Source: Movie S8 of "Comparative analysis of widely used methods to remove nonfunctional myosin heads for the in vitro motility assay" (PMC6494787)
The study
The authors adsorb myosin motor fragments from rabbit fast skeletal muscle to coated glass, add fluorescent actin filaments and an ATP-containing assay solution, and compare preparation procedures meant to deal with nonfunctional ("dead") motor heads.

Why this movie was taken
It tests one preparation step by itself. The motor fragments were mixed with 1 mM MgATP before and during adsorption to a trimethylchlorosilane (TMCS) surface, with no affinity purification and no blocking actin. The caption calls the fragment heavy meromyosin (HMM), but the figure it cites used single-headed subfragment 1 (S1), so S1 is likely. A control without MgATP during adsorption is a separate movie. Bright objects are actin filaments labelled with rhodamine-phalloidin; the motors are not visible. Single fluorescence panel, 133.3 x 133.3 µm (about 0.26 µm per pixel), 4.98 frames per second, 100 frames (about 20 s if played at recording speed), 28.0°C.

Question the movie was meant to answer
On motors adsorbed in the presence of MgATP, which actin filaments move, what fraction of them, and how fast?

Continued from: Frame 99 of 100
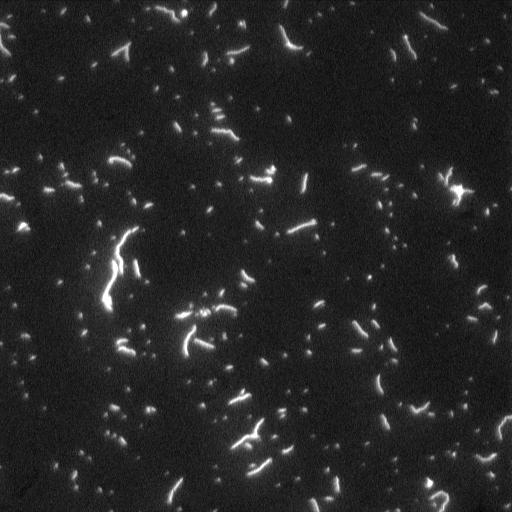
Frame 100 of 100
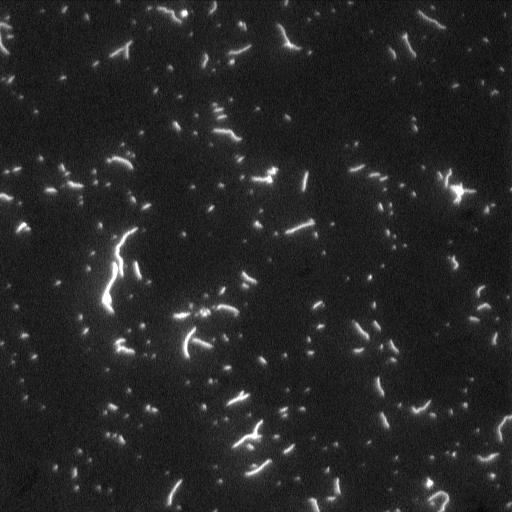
Active heads keep sliding the longer actin filaments to the last frame. Only about 0.2 s has passed, and several rods move roughly 0.5-0.7 µm, matching the earlier 2-3 µm/s but too small a step to refine it. The rods flanking the former clump slide slightly farther apart while the core's specks stay bound. Their opposite motion again points to polarity-directed pushing rather than drift.

At the star-shaped pile-up, the thin arm gains about half a micrometre as the lower arm shortens, supporting a filament escaping while more actin feeds in. The knot just formed by two short rods already begins opening into an inverted V, favouring overlap over a lasting dead-head grip. Two other short rods touch at one end to form a hook, probably another encounter.

The two isolated bright knots remain fixed; this interval cannot show whether dead heads hold them.

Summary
Myosin heads fixed to the TMCS surface bind actin, swing, and release it when they bind MgATP; many acting out of step slide each filament along its axis. From the first seconds to 19.9 s they drive nearly all the longer filaments at about 2.4 µm/s, with no change over time. Neighbours head in different directions, as expected when each filament's polarity sets its course. Leads wander and rears follow, forming hooks and a nearly closed loop at 10.6 s that opens by 11.6 s. Filaments that meet usually pass: a head-on pair piles up at 6.6 s and is clear by 8.6 s.

Most apparent breaks, branches and S-bends were separate filaments that met, overlapped and parted. The likeliest true break is a short tail that comes off the tight hook at about 12 s. Held fronts are rarer. At about 11 s a rod runs into a row of fixed specks and becomes a bright clump; more actin joins it until about 17.5 s, and most has left by the end. A few other rods fold into knots when their fronts stop; several reopen within about 2 s, but two formed near 16.5 s are still closed at the end.

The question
The movie answers it, apart from the cause. At least 95% of tracked filaments longer than about 3 µm move, and 80-85% of objects of 2-3 µm, a class that includes blurred fixed specks. Filaments of 2-8 µm slide at a mean of about 2.4 µm/s (SD 0.3), with no clear effect of length; moving pieces under 1.5 µm drift more slowly, at about 1.7 µm/s. About 39 specks keep their places in all 100 frames, roughly 16% of the 247 or so objects in view, so the fraction for all actin is lower.

The paper's control movie without MgATP (Movie S7) also moves well: about 2.8 µm/s, at least 85% of filaments longer than 3 µm, and fixed specks near 20% of objects. With one movie of each, MgATP during adsorption may slightly lower the share of stuck actin, but it is not needed for good motility and does not raise speed here. In related work, HMM on TMCS without purification or blocking actin gave motile fractions of 0.7-1 (PMC11445438). The companion HMM movie with MgATP (Movie S6) is faster, near 4 µm/s, which fits S1 in this one.

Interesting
1. Some fixed specks act as traps for fronts. Rods fold up on specks present since frame 1 at about frames 44-51, 75-86 and 80-100, and the row of specks catches a rod at frames 55-60. Yet an 8.6 µm filament slides over a speck beside that row at constant length and without stopping (frames 67-84). Dead heads could make the difference, if a front must hit one squarely; bare glass or stuck actin are alternatives. I am confident the sites persist, unsure of the cause. Raising ATP, adding blocking actin and labelling the motors would help separate these.

2. Kinks stay in place while filaments thread through them (frames 69-84). Heads along the path probably hold actin against its stiffness, so bends might report local head density. I am fairly sure of the threading, less so of the cause. Varying motor density and measuring curvature would test it.

3. Oppositely directed filaments overlap without obvious slowing: a short piece travels along an 8 µm filament and leaves its rear (frames 42-54). Enough heads may reach both, or one may ride slightly higher. Overlap is well supported, the arrangement unknown. Two-colour actin, speed during overlap and height-sensitive imaging could test this.

